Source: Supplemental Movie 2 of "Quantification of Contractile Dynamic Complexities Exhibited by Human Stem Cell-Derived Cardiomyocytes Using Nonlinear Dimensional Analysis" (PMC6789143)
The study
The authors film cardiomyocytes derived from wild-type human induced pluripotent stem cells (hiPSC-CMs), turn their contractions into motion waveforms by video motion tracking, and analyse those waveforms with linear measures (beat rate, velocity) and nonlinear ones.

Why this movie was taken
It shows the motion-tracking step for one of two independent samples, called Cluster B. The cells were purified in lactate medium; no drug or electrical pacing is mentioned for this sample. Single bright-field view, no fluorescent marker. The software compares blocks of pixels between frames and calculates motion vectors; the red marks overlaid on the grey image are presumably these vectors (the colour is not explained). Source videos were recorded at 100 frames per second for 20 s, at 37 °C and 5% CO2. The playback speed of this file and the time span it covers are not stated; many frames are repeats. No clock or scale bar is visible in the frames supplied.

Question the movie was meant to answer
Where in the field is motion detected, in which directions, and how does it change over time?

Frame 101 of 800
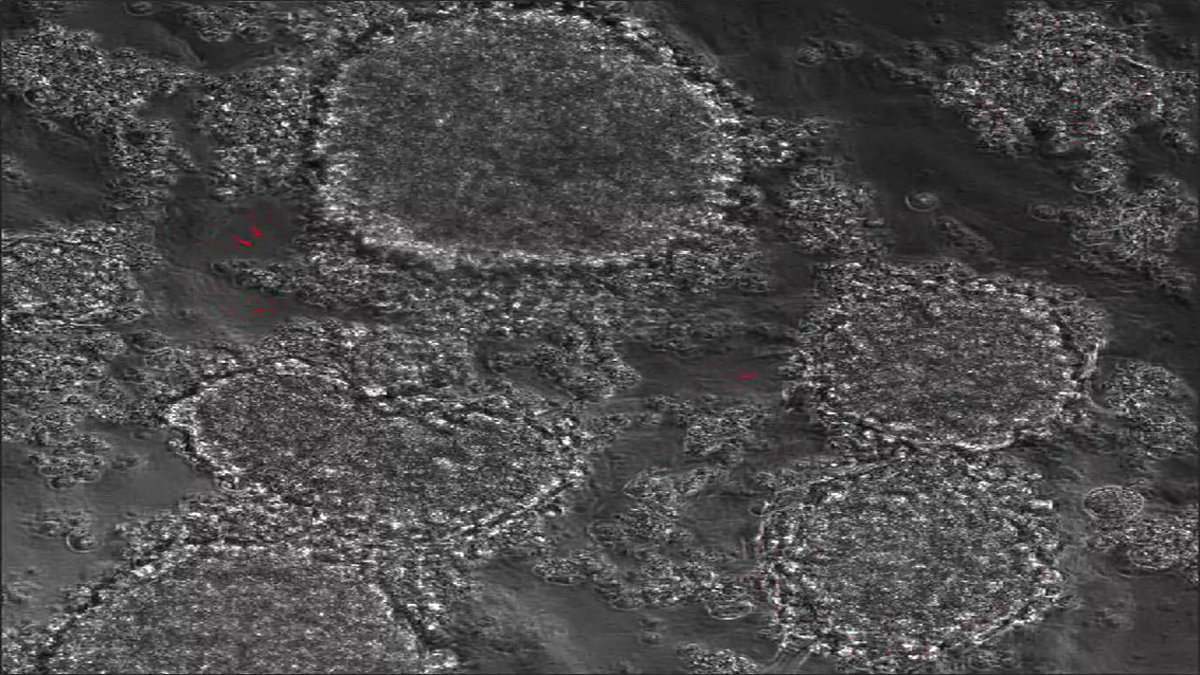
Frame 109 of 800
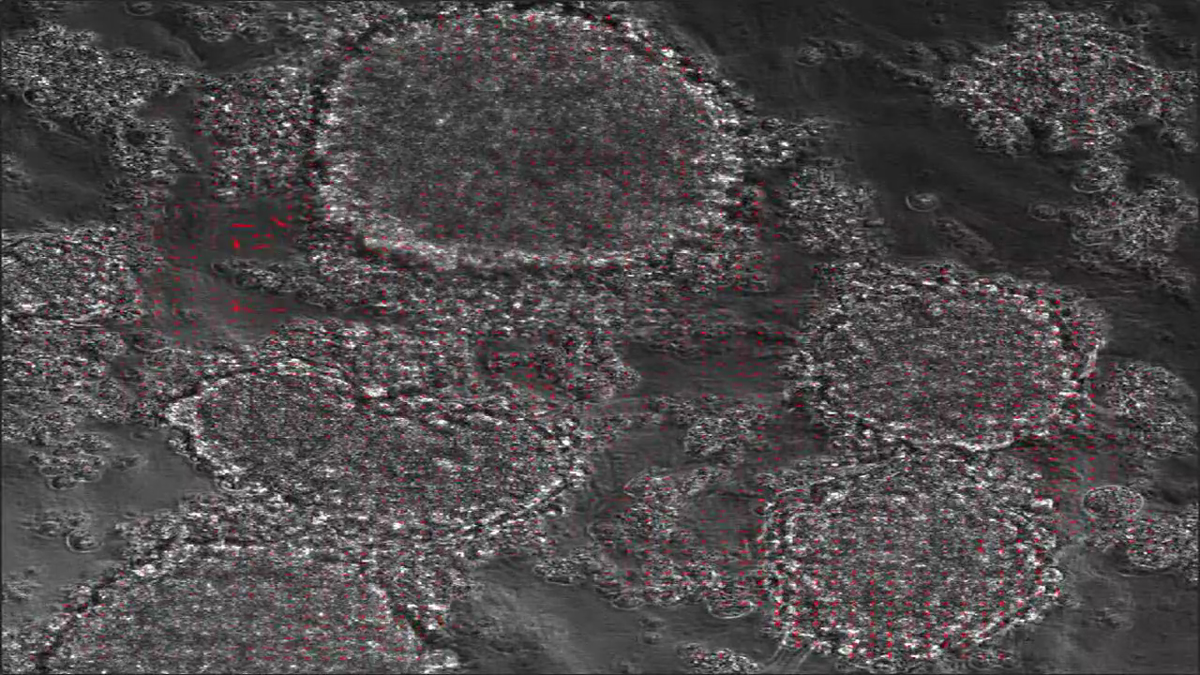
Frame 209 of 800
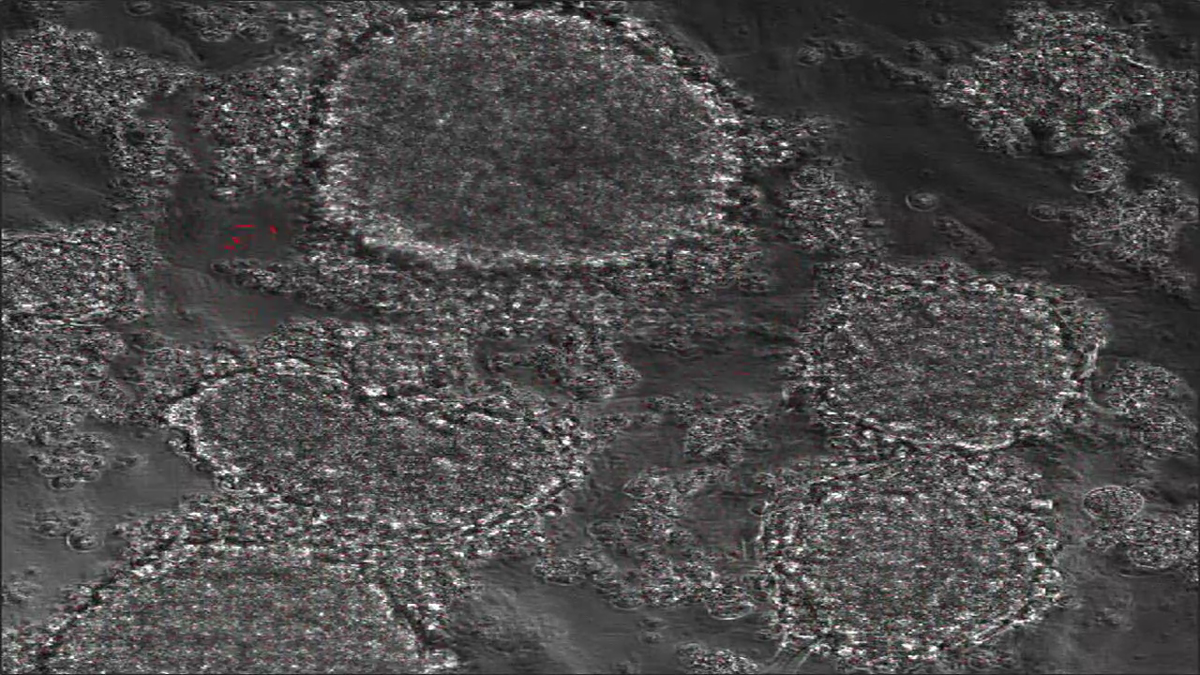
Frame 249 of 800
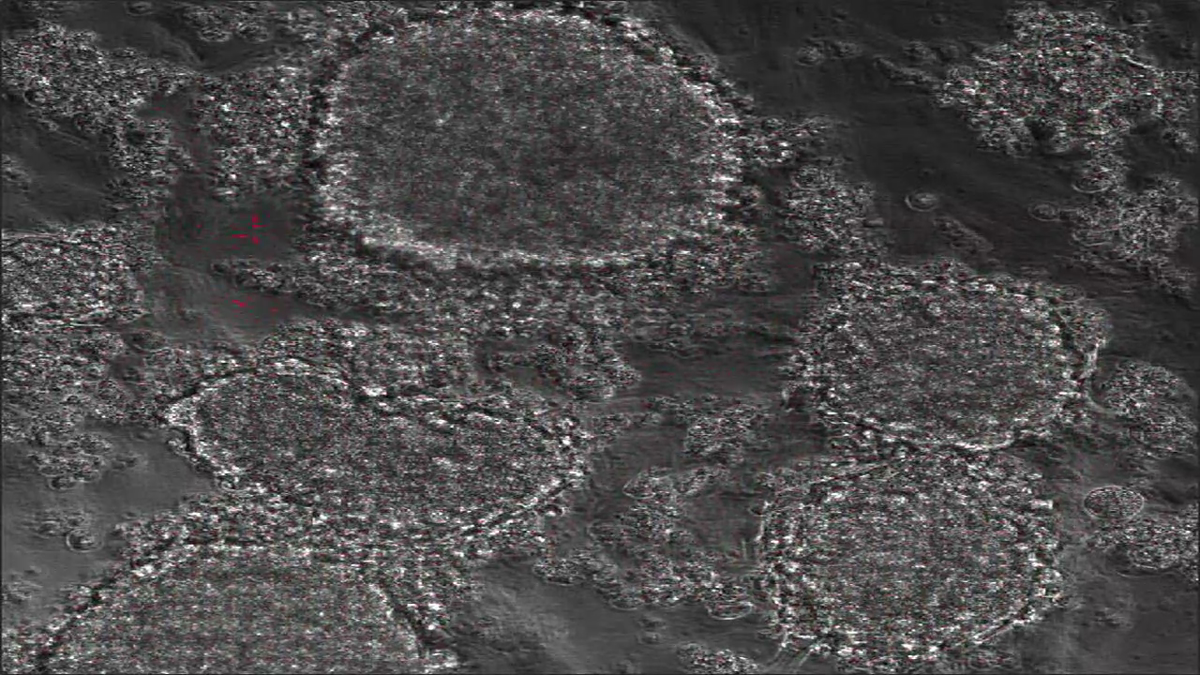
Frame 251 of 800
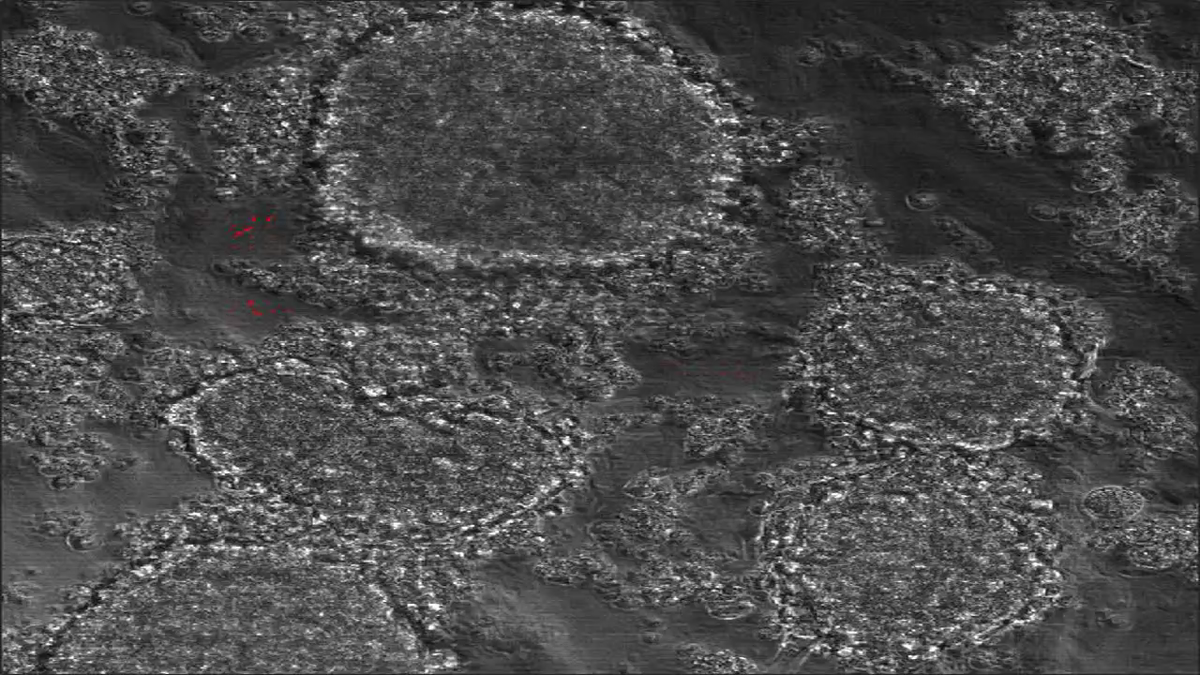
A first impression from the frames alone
The onset order skips a cluster: upper-right group, then lower-right cluster, then the cluster lying between them. In all four beats the loose upper-right group moves first, the lower-right cluster follows, and the upper right-hand cluster, which lies between them, comes later. At frame 279 the lower half and sides of the lower-right cluster already carry vectors, while its side facing the upper cluster is quieter and the upper cluster moves only along its rim. A single wave crossing contiguous tissue with equal delays should reach the middle cluster second. Inference: activation may enter the lower-right cluster from below or through tissue outside the view, two sites may be entrained to one rhythm, or the middle cluster may have a longer delay between excitation and shortening. In other hiPSC-cardiomyocyte sheets, mechanical and electrical order differed (PMC7511828, cited in the notes).

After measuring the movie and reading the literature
A middle heart-cell cluster shortens slightly late
In four of four beats of one culture, a heart-cell cluster lying between two others shortens, on average, about 10 to 15 ms after the farther one, but the movie cannot tell a skipped electrical wave from a slower or unevenly stretched cluster.

Several heart-cell clusters beat together in this field. The first reader saw a loose upper-right group start, then the lower-right cluster, and only then the cluster between them, and asked whether activation skips the middle one. Deciding that needs voltage or calcium, a wider field and the full-rate video. None is available, so the cause is untested.

What is seen: averaged over whole clusters, area shortening follows the reported order in four of four beats. The middle cluster reaches 10% of its peak 1.5 +/- 0.2 file frames after the lower-right one with the red marks masked, and 1.2 +/- 0.2 without masking; the extrapolated foot differs by 0.8 frame. If a file frame is 10 ms, inferred from the beat interval, this is 8 to 15 ms, less than one decoded step. The lag grows to 3.2 frames at half shortening, as a slower rise would give.

First motion does not show the same order: the middle cluster shifts 0.1 px slightly before the lower-right one in four of four beats. That is weak, since the file appears stretched horizontally and this shift is horizontal, and at 0.3 px the middle cluster is later. The middle cluster is also uneven. Its right side starts before its left in four of four beats, and its left is first stretched in three of four.

One test went against me. I had argued that the corner nearest the leading group shortens before the lower-right cluster, which would remove the skip. That corner was chosen after the fact. In equal windows laid over everything, only 2 to 3 of 25 in the middle cluster lead the lower-right cluster at 10% in all beats, and at most 1 of 25 at both 10% and 30%; background windows do so about as often. The claim is withdrawn. The lower-right cluster's side facing its neighbour is indeed later than its centre at 10% and 30% in four of four beats, but only three of four at an absolute threshold. This fits the reader's idea of another entry route without showing it.

Movie 1 shows another field and cannot test the skip, though there too shift order and half-shortening order of two clusters disagree in five of five beats. The paper reports field-wide waveforms and a time-averaged map, not onset order.

The nearest known result is PMC9299844: neighbouring areas of a monolayer with identical action potentials start contracting tens of milliseconds apart, with weaker cells modelled as stretched by stronger ones. What is left is one small, repeatable lag in one culture, most simply read as uneven, slower shortening in tethered tissue.

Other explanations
(1) Activation reaches RL by another route (from below, outside the view, or a second entrained site). For: RL leads RU in whole-cluster shortening 4/4; RL's side facing RU is later than its centre at 10% and 30% 4/4. Against: that gradient weakens to 3/4 at an absolute threshold; the foot lag is only about 8 ms; motion does not show electrical entry. About 20%.
(2) Longer excitation-to-shortening delay of RU as a whole, with ordinary electrical order. For: the later median RU window. Against: RU is strongly graded from right to left rather than uniformly late. It overlaps the best reading. About 20%; untested.
(3) Codec, arrow or sampling artefact. For: lags are below one decoded step; red residue and keyframe resets. Against: the order is the same in 4/4 beats with and without arrow masking, and RU shifts of about 0.2 px are visible at onset. About 5% for the whole-cluster order.

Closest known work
PMC9299844 (opened, passages), the nearest: hiPSC-CM monolayers on rigid surfaces; heatmaps put high local contraction start times beside low ones on a 100 um grid with a 0-40 ms scale, although action potentials in the same areas are identical; a model has stronger cells stretching weaker ones and delaying their transients. Same: tens of ms of local mechanical timing spread, with stretch before shortening. Differs: flat monolayers, start time defined at 50% amplitude, voltage measured.
PMC7511828 (opened, passages): excitation spreads in one direction over a sheet while contraction starts at multiple sites, out of electrical order. Differs: sheets on electrode arrays.
PMC8313529 (opened, passages): cardiac spheroids synchronised by mechanical coupling alone. No onset order.
Left as new: only that in one culture a cluster between two others lags the farther one in mean shortening, 4/4 beats.

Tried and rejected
My earlier claim that RU's corner leads RL and refutes the skip: withdrawn, because the corner was chosen after seeing the map and equal-size windows do not support it. My earlier statement that Movie 1's top-left cluster moves first: corrected, it precedes the bottom-left in 5/5 but the top-right precedes it in 3/5. Red-mark area as a clock. Displacement magnitude as onset: mixes bodily shift with shortening, and a textureless 'empty' ROI also reads up to 2 px. Affine fits of sub-regions: too noisy.

